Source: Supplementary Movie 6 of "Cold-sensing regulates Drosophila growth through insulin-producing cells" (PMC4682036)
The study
The authors ask how rearing temperature affects body size in Drosophila. They study the insulin-producing cells (IPCs), which lie medially in the central brain, and a set of neurons in the larval head labelled by the driver line 11216-Gal4, using calcium imaging, optogenetics, and measurements of pupal size and feeding.

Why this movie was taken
It is the control for an experiment in which 11216-Gal4 neurons carrying the red-light-activated channel Chrimson are stimulated while calcium is recorded in the IPCs. The larva here has the calcium sensor GCaMP6.0 in the IPCs (dilp2-LexA driving LexAop-GCAMP6.0; brighter when calcium rises) but no Chrimson in 11216-Gal4 neurons. The larva's posterior half was removed and the rest held under a coverslip. Single greyscale panel, widefield fluorescence, 20x objective. Red light (620 nm) is given for 50 s; the words "red light" mark when it is on. The methods give 2.56 frames per second for calcium imaging; no clock or scale bar is seen in the first and last frames.

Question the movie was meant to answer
Does GCaMP fluorescence in the IPCs change with red light when Chrimson is absent, and if so, when and in which cells?

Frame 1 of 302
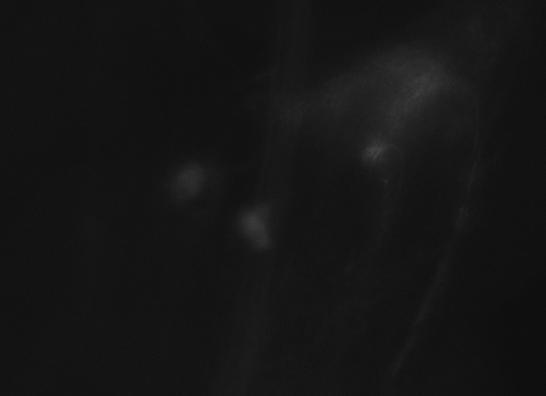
The insulin-producing cells (IPCs) are at rest or at low activity, before any red light: two soft patches of GCaMP glow dimly in the head, and no "red light" label is shown. These are probably the left and right IPC clusters, since larvae are known to have about seven IPCs in each brain hemisphere, near the midline. Deep tissue and widefield blur merge the cells, so single cell bodies cannot be told apart, and one frame cannot set a calcium level. The brighter streaks and long curved line elsewhere are probably autofluorescent cuticle, mouthparts or tracheae.

From other work, IPCs act as the fly's counterpart of pancreatic beta cells. When they depolarise, calcium enters and drives release of insulin-like peptides such as Dilp2 into the hemolymph, promoting growth. They integrate nutritional and neural signals, and the study asks whether 11216-Gal4 neurons supply one such input.

Here those neurons lack Chrimson, so 620 nm light should not open a channel in them. The movie therefore tests whether light itself could change the IPC signal, through photoreceptors, warming, or leakage into the detector. Leakage should switch instantly with the lamp across the field; a cellular response should be confined to the IPCs and follow calcium kinetics.

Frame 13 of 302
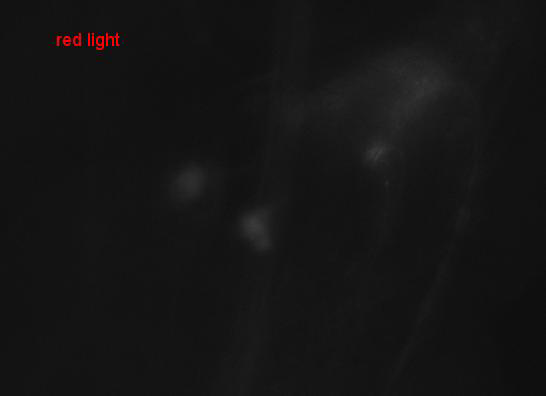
The IPCs hold a steady GCaMP signal through about 5 s of baseline (at 2.56 frames per second), and they look the same as red light begins between frames 12 and 13. Neither cluster flashes or ramps up, so no large calcium event occurs in the pooled signal; small transients in single cells could be lost in the blur.

The background also shows no jump when the label appears, which argues against strong leakage of 620 nm light into the detector. The streaked tissue outside the IPCs dims smoothly, by about a tenth since the first frame and already before the red light, while the clusters stay within about 1%. This is probably bleaching of autofluorescence by the GCaMP excitation light rather than an effect of red light.

The absence of an IPC response is not yet informative. The light has been on for less than a second, and GCaMP typically needs a few hundred milliseconds or more to brighten. A slower route, through photoreceptors or warming, could take seconds to reach the IPCs.

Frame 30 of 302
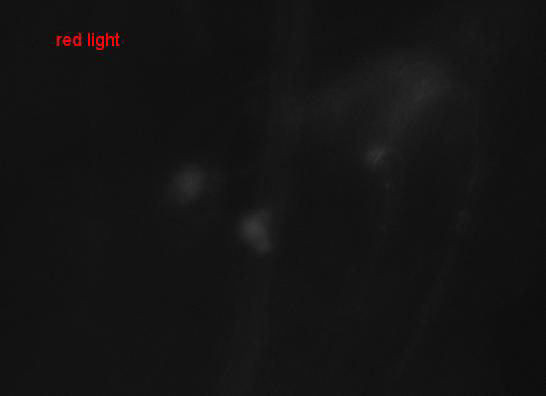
The IPCs stay at their resting GCaMP level through about 7 s of red light: neither cluster flashes, ramps up or visibly dims, and the two look as steady as they did before the light. This is now informative for fast routes. Several seconds is ample time for GCaMP to report calcium entry through a directly opened channel or a few synapses, so 620 nm light alone does not strongly or quickly drive these cells. A slower effect, such as warming or a hormonal signal, remains possible, as do small changes in single cells hidden in the pooled blur.

The tissue outside the IPCs keeps fading smoothly with little movement, as expected for bleaching of autofluorescence. If GCaMP in the IPCs bleaches too, a slight calcium rise could be masked, so the steady signal rules out only a sizeable response.

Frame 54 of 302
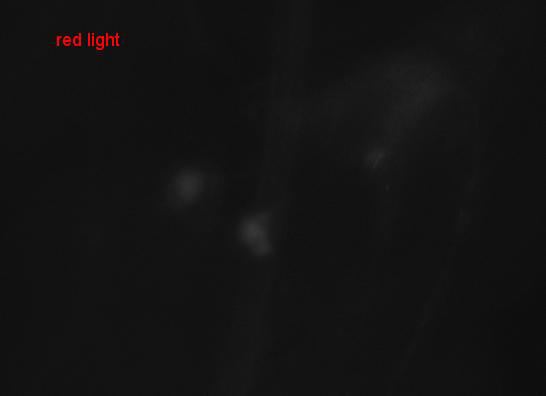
The IPCs remain at their resting calcium level through about 16 s of red light. GCaMP in both clusters shows no transient or slow ramp in its total signal, which has slipped by about 3%. This extends the negative result from fast synaptic routes to slower ones: warming by the lamp, or modulatory input from photoreceptors acting over ten seconds or so, has not visibly raised IPC calcium either. Hormonal effects lasting minutes are untested, and small or single-cell changes could still be hidden in the pooled blur.

The two sides differ in one way: the rounder cluster has tightened since the start, its centre about 5% brighter while its rim dims. Because its total does not rise, this probably reflects a small change in the depth or tilt of the brain rather than calcium entering the cells.

The tissue outside the IPCs keeps fading smoothly while the clusters hold nearly constant, which fits bleaching of autofluorescence and also shows that the excitation light is not simply dropping. The clusters and the neighbouring bright spot shift together slightly, probably slow settling of the larva under the coverslip, so this drift is not a sign of IPC activity.

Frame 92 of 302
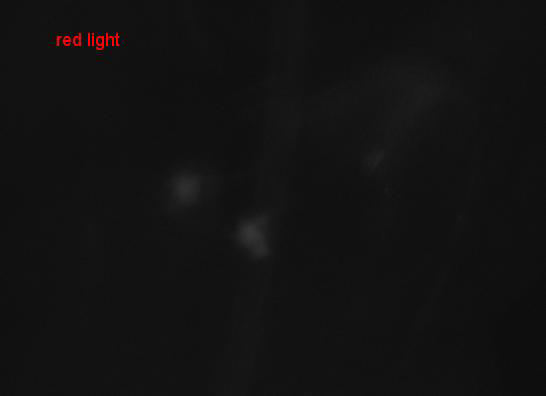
The IPCs stay at their resting calcium level through about 31 s of red light, well past half of the 50 s stimulus. Neither cluster shows a sustained rise or fall in GCaMP. In the more sharply focused cluster, no lobe brightens relative to the rest, so there is no sign of a subgroup of IPCs being recruited while the others stay quiet. A slowly building response to warming or photoreceptor input is therefore less likely, though brief or small single-cell transients could still be missed.

The steady signal has one limit: no spontaneous calcium event has been seen, so this movie alone does not show that these IPCs could respond if driven. That has to come from the Chrimson-carrying larvae.

The tissue outside the IPCs keeps fading slowly, as expected for bleaching autofluorescence, and the slight shared drift still fits settling of the larva.

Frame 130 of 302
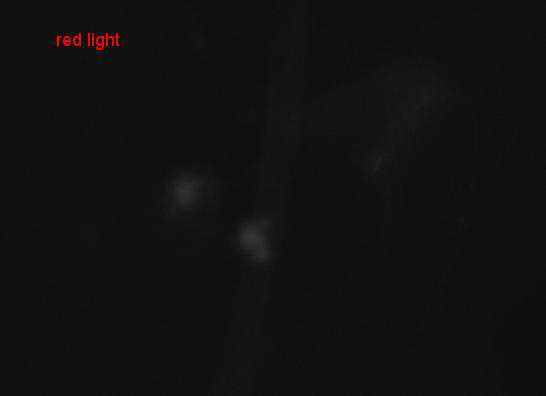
The IPCs are still at their resting calcium level after about 46 s of red light, close to the end of the 50 s stimulus. GCaMP in both clusters shows no transient, late ramp or sudden drop. Almost the whole stimulus has therefore passed without a visible light response, so a slow build-up through warming or photoreceptor input now has little time left to appear while the light is on.

Both clusters have dimmed smoothly by about 7% since the start without becoming softer: the lobed cluster keeps its width and the rounder one is still tighter than at first. Bleaching of GCaMP therefore explains the dimming better than loss of focus or a fall in IPC calcium. The tissue outside them fades much further, and everything continues to drift together.

The end of the light, expected near frame 140, is the next useful test: a change there could reveal a rebound in the IPCs or a small, steady light leak that earlier frames could not exclude.

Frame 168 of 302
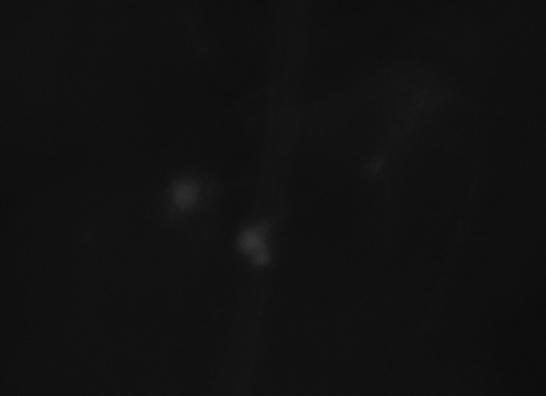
The IPCs stay at their resting calcium level as the red light ends, between frames 137 and 138, and for about 12 s afterwards. GCaMP in both clusters neither drops nor flares at light-off, so there is no visible sign of a light-driven calcium rise that then decays, or of a rebound after inhibition. This is long enough for GCaMP to follow either change if it were sizeable.

The clusters and surrounding tissue also show no step down when the lamp goes off. Together with the absence of a step at onset, this makes a substantial leak of 620 nm light into the detector unlikely.

The full stimulus has therefore passed without a visible response in either cluster. Small or single-cell changes remain untested in the pooled blur. The further shift of the clusters, shared with nearby tissue, still fits settling.

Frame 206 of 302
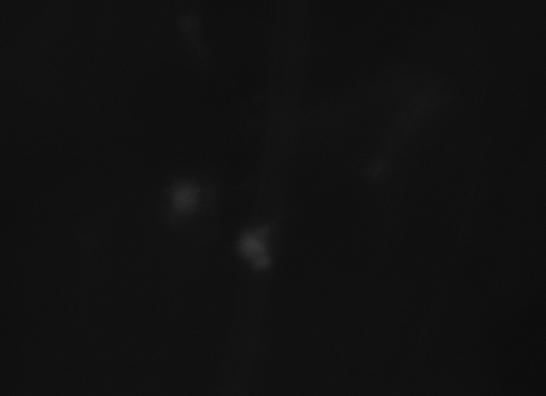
The IPCs of the lobed cluster show the first calcium-like event of the movie, beginning about 19 s after red light ended. From about frame 187 the cluster's GCaMP signal climbs over several seconds, reaching 6-8% above its level just before by about frame 204. Its main body and its smaller lobe rise together, and the rounder cluster does not change. A rise confined to one side suggests a weak calcium increase in some or all of the IPCs there.

A small round spot far from both clusters lights up at the same moment, within about 2 s (frames 187-191), at the end of a faint streak that was already visible. It stays attached to the same tissue and has only begun to fade by frame 206. Fast brightening in place, timed with the cluster, fits a calcium rise in an IPC process or terminal better than tissue moving through focus. In other larvae, IPCs are known to send processes to the corpora cardiaca and to the subesophageal ganglion (PMC8281472), but the frames do not trace this spot back to a cell body.

The cause of the event is not shown. It could be spontaneous, or a weak delayed effect of the light; the lack of any earlier event and the 19 s gap do not decide between them. A slight shift of the larva occurs here too, but similar shifts earlier brought no such brightening.

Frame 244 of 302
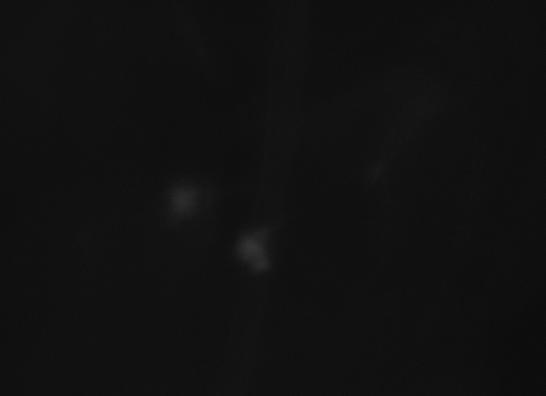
The IPCs of the lobed cluster recover slowly from their small calcium-like event, so that about 41 s after the red light ended most of the rise has gone. Their GCaMP signal falls by about 3% between frames 206 and 244, still slightly above its level before the event. The rounder cluster dims only by about 1%, as bleaching would predict, and shows no delayed transient or ramp of its own.

The distant spot fades in place over the same period: it is at about half its peak near frame 217 and back to a faint trace by about frame 235, leaving the thin streak it sat on. A rise within about 2 s followed by a decay over 15-20 s resembles calcium entry followed by slow clearance in a neurite. The spot falls faster than the cluster, which would fit a thin process clearing calcium sooner than cell bodies, although this is a guess from one event.

No second event follows. The post-light record is now nearly as long as the stimulus, so any other late change must have been smaller than this one or confined to a few cells.

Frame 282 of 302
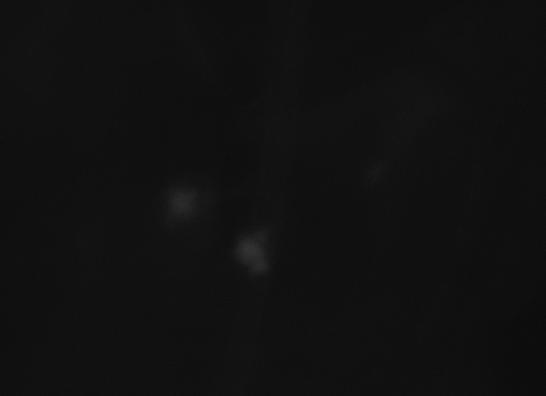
The IPCs return to quiet: about 56 s after the red light ended, GCaMP in the lobed cluster is back near its level before the small event, and no further transient or separately brightening lobe appears. The rounder cluster also dims by about 3%, most simply by bleaching. The distant spot does not light up again, so the event is single in this record. The clusters keep drifting together, as expected for settling.

The post-light record now slightly exceeds the 50 s stimulus. A calcium rise that follows the light closely is absent, and the only late change is the brief, one-sided one.

For the parent experiment, a large IPC calcium rise under the same light in Chrimson-carrying larvae would be hard to blame on photoreceptors, warming or detector leak, and would probably reflect activation of 11216-Gal4 neurons. A late rise of only a few percent on one side would not be, because this larva produces one without Chrimson. The event also suggests that at least some of these IPCs can still change their calcium, though it is too small to show how strongly they could respond.

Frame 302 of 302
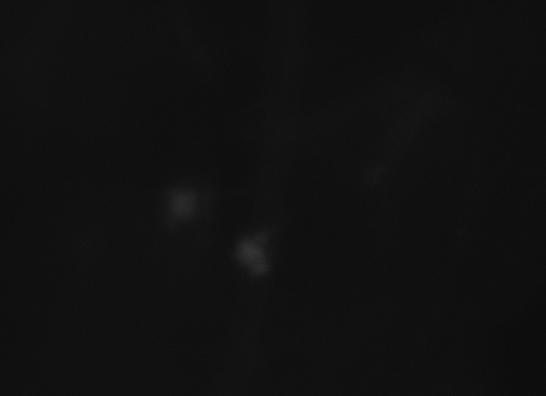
The IPCs end the recording at a resting calcium level: in the last 8 s, to about 64 s after red light ended, GCaMP in both clusters shows no transient or ramp and no lobe of the better-focused cluster brightens alone. The slow shared drift continues at about its earlier rate; by now it has carried the clusters about a third of the distance between them, so the larva has not finished settling.

Across roughly two minutes, then, neither IPC cluster responds visibly to red light without Chrimson at onset, during the 50 s of light or at its end. The one change is the small, single rise in the lobed cluster, with its distant process-like spot, about 19 s after light-off. Probably the light does not reach these cells through photoreceptors or warming strongly enough to open their calcium channels.

Resting GCaMP stands clearly above the tissue around it, with the cluster centres more than twice as bright, so a doubling of the signal would have been plain. Whether the late rise is spontaneous or weakly light-linked needs repeats in several larvae, with and without red light.

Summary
The insulin-producing cells (IPCs) release insulin-like peptides when depolarisation lets calcium in, as known from other work, so GCaMP in them reports a step that promotes growth. Here both probable IPC clusters rest for the first 73 s of a 118 s record (302 frames at 2.56 frames per second). They are quiet through about 5 s of baseline, show no transient or ramp when red light begins (frames 12-13), stay level through about 49 s of light, and neither drop nor rebound when it ends (frames 137-138).

About 19 s after light-off, one small calcium-like event appears. The lobed cluster brightens by 6-8% from frame 187 to about 204 and recovers slowly; the rounder cluster does not change. A distant spot, probably an IPC process or terminal, lights up at the same moment and fades over 15-20 s.

Otherwise the clusters lose roughly a tenth of their signal while the surrounding tissue loses most of its own, which fits bleaching. Everything drifts slowly, by about a third of the distance between the clusters, as the larva settles. Without Chrimson in the 11216-Gal4 neurons, red light alone therefore probably does not drive the IPCs strongly through photoreceptors or warming.

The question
No change in IPC fluorescence follows red light while it is on, at its start or at its end, in either cluster. The only change comes about 19 s after light-off, in the lobed cluster alone, and is a few percent. Neither light change produces a step across the field, so substantial leakage of 620 nm light is unlikely.

The comparison movie with Chrimson (Supplementary Movie 5) shows what a response looks like: one cluster roughly doubles its signal from about 36 s into the light, and the other rises by up to about 90% only after light-off. A response of that size is clearly absent here. The late event is more than ten times smaller, but it falls in the period when the second Chrimson cluster was active, so timing alone cannot show whether it is spontaneous or weakly light-linked. Blur merges the cells, and bleaching could mask changes of a percent or two.

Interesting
1. One IPC cluster rises slightly by itself, 19 s after the light. It may be spontaneous: adult IPCs fire spontaneously at rates from 0 to 1.4 Hz that differ between cells (PMC11778929). A weak delayed effect of light is the alternative (low confidence). Longer recordings of single IPCs in several larvae, with red light at random times or omitted, would test this.

2. A distant spot lights up within about 2 s, together with the cluster, at the end of a faint streak. It is probably an IPC process or terminal (moderate confidence): in the Chrimson and cooling movies, small spots away from the cell bodies also brighten when the IPCs are active. Larval IPCs project to the corpora cardiaca and subesophageal ganglion (PMC8281472). A membrane marker in the IPCs with volumetric imaging would show which site this is.

3. The rounder cluster tightens over the first half minute or so, its centre brightening by up to about 7% while its rim dims and its total does not rise. Movement of the brain in depth is likelier than calcium (moderate confidence), and a centre-only measurement would have mistaken it for a slow response. A calcium-insensitive red protein in the IPCs would separate the two, and would also correct for bleaching.

